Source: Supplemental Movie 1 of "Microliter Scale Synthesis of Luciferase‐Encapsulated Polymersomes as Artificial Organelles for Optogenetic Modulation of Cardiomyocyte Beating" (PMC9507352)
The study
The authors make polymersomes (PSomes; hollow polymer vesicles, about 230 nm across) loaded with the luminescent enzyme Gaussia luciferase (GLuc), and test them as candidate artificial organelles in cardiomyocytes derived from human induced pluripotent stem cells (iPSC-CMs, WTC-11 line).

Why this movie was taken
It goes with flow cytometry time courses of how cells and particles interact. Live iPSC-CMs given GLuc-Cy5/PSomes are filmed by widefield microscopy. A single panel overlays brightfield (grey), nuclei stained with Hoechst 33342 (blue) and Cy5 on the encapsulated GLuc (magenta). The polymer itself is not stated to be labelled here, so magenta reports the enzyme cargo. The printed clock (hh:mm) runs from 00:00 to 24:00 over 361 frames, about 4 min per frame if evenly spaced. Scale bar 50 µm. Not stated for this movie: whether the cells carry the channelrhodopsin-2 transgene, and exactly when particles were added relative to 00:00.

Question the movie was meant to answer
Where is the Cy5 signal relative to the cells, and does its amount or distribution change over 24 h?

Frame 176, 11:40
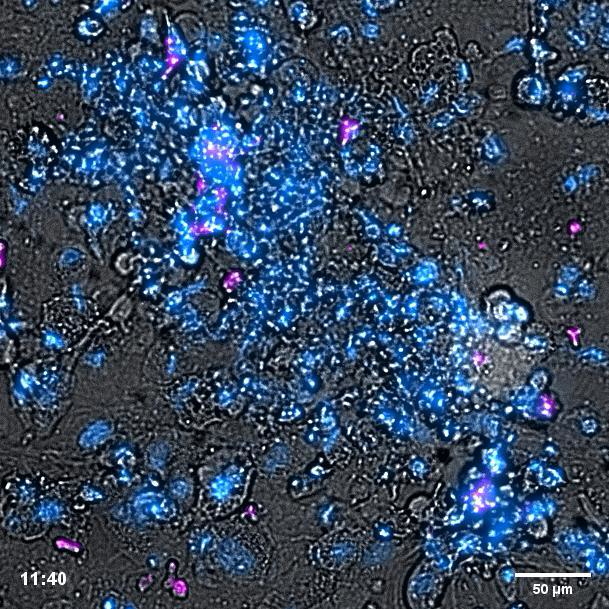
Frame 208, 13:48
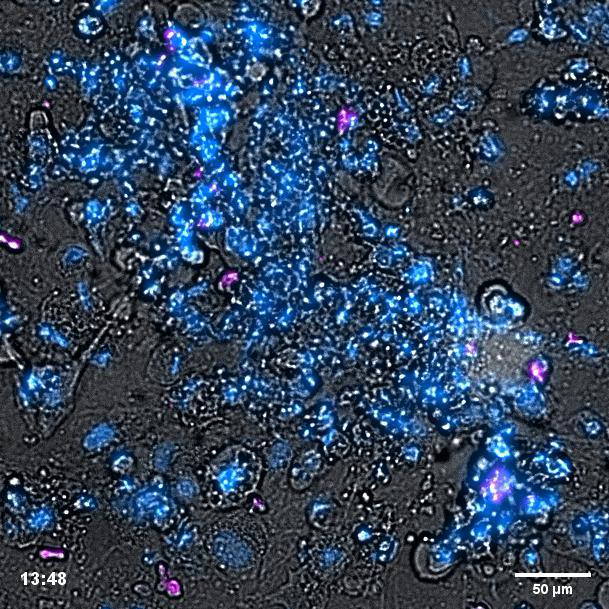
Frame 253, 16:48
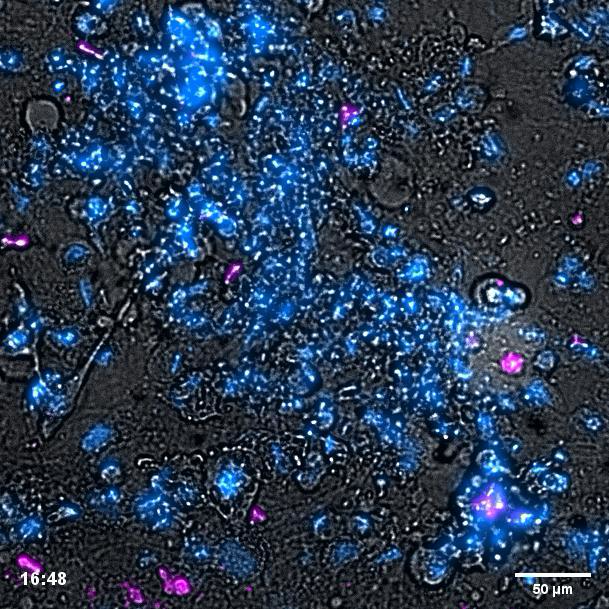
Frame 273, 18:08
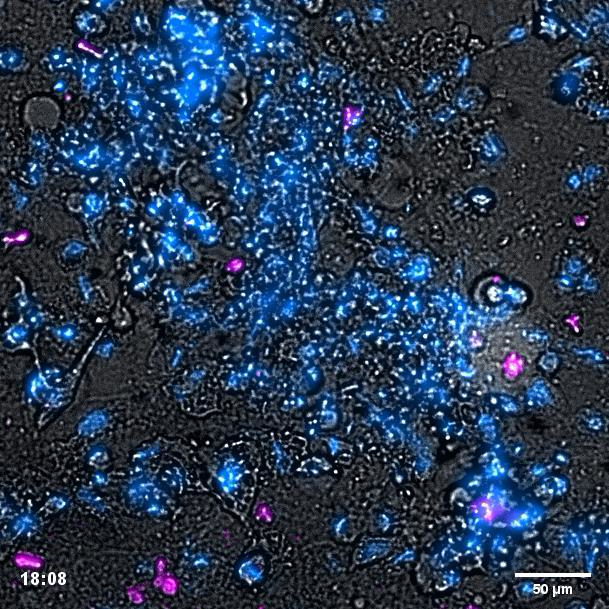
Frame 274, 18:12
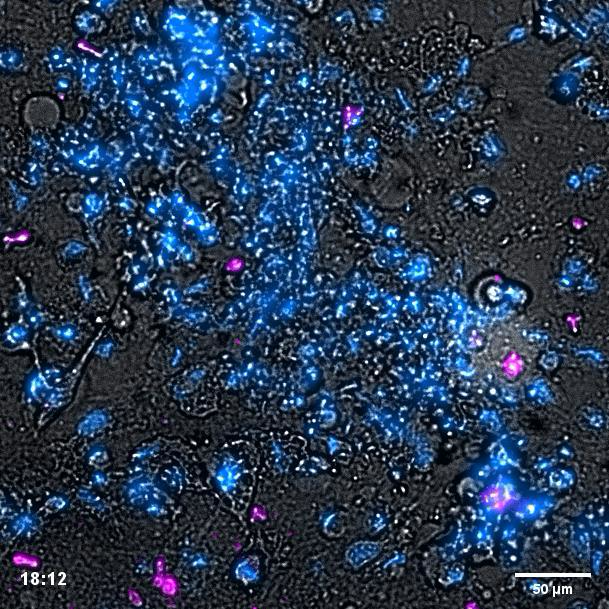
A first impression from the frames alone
A Cy5 dot stays beside one small Hoechst body for about 14 h while changing sides around it. Seen: from about 09:36 to 24:00 a single compact Cy5 dot stays within very roughly 6–16 µm of one small bright Hoechst body on otherwise open substrate. It lies below it (11:40), to its left (19:12), below (19:52), then to its lower right (21:12–24:00). From about 20:32 a few fainter specks sometimes appear around the pair, and at 24:00 they form a loose arc. The notes do not mention this pair. Established: endolysosomes gather near the nucleus and can shift around it. Inference: the pair may be one small motile cell holding cargo in a large endosome, with the specks marking its thin cytoplasm. That would make it the cleanest single-nucleus uptake candidate here, and possibly not a cardiomyocyte. A particle tethered to an apoptotic body is the main alternative.

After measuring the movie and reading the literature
A cargo dot beside one restless Hoechst body
For about 14 hours one speck of enzyme cargo stays about 10 µm from one unusually mobile small Hoechst-stained body and changes sides around it, but the two do not move together, so the movie cannot tell a small cell carrying cargo from debris beside a particle.

Tests against the cell reading come first. The first reader asked whether dot and body move together. From frame 142 to 361 they do not: displacement correlation is about zero at every lag from 4 to 160 min. The same kind of test finds shared motion in 7 of 9 other Cy5 object-nucleus pairs at lag 5, partly sheet drift, and would catch a shared step of 1.5 µm per frame in over 90% of trials, though only about half at 1 µm. The body also changes apparent orientation between frames more than any of the other Hoechst peaks compared. Both results suit a loose fragment. Membrane, death and lineage stains, which would decide, do not exist for this movie.

The observation itself holds. One compact 6-7 µm Hoechst body and one Cy5 dot stay a median 9.9 µm apart, within 6-16 µm in 93% of 216 tracked frames, with the dot moving below, right, left, above and below. It is not stage shift or repeated frames. Dot identity is uncertain around frames 308-310. Closeness alone says little: sharing one patch gives nearly the same separation, and random points are a median 11.5 µm from a Hoechst peak.

For a cell: this is the most mobile of 166 Hoechst peaks, 2.6 µm per 4 min against about 0.76 at the 95th percentile, and it has wandered since about frame 26. In one hand-read episode, frames 77-90, the dot jumps left and the body follows. They then part to 33 µm, a neighbouring cell pulls away, and by frame 141 a dot is beside the body again. That is one event each, the dot is often undetected in frames 127-139, and over 65-128 the vertical positions are not positively correlated (-0.31).

I hold a small motile cell with cargo and a dying fragment beside a particle as about equally likely (0.4 each). No outline, no proof of uptake; late specks flicker; brightening follows a field-wide Cy5 rise. Figure S17 shows little LysoTracker overlap, so a 'large endosome' has no support.

The paper uses the movie only to illustrate internalisation. Figures S12 to S14, S17 to S19 and 3 do not show this behaviour. Polymersomes moving near nuclei are known (PMC6940201); what is left is one unexplained long track. The other two movies lack the channels.

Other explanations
1. Apoptotic or pyknotic fragment and a separate particle, jostling independently in one gap, ghost or larger cell: about 0.4. For: compact 6-7 µm body, most strongly turning of the peaks compared, zero joint motion, dying and blebbing cells all around and a bleb swelling beside it. Against: single-interval moves of about 14 and 21 µm (frames 76-77, 129-130; the second coincides with the neighbour pulling away and could be passive), about 22 h without fragmenting, and the one follow-the-dot event. Slow sublinear MSD, 10 µm2 at 4 min to 53 at 160 min, is not free diffusion but fits a confined or viscous space.
2. A phagocyte holding both an apoptotic body and a Cy5 particle, its own nucleus unseen: about 0.12. Not excluded.
3. Chance neighbours: about 0.08. Random points lie a median 11.5 µm from some Hoechst peak, so nearness is ordinary; the same body throughout and the earlier shared shift speak against.
4. Tracking or frame artefact: excluded for the pair. The late specks may be display gain or Cy5 noise.

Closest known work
Nearest opened: PMC6940201: polymersomes in PNT2C2 and U2OS cells move along microtubules at up to 1 µm/s, median 17.7 µm from nuclei in fixed PNT2C2, perinuclear in U2OS. Same: polymersome cargo moving near nuclei. Differs: second-scale tracking, other cells, no single nucleus followed for hours. Left as new: one hours-long dot-and-body track in an iPSC-CM culture, unexplained.
PMC8487646 (opened): lysosomes and macropinosomes placed rear and front in migrating dendritic cells. Differs: no polymersomes, no iPSC-CM.
PMC12657418 (abstract only): macrophages arise with myocardium in iPSC organoids; 3D, not this lactate-selected 2D culture.
PMC9507352 is the source paper (opened).

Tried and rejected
- Nearest-peak tracker lost frames; replaced.
- Automatic back-tracking before frame 129 locked onto neighbours; hand-read positions used, no null was run on them.
- Joint motion after 142: tested, negative, with positive controls and power.
- Orientation control first returned mostly no value; redone, against the cell reading.
- Specks as cytoplasm: first profile included the dot; redone without it; intermittent, not supported.
- Brightening as local accumulation: not separable from the field-wide rise.
- Cannot be run: membrane, death, quench, LysoTracker and lineage stains on this cell.

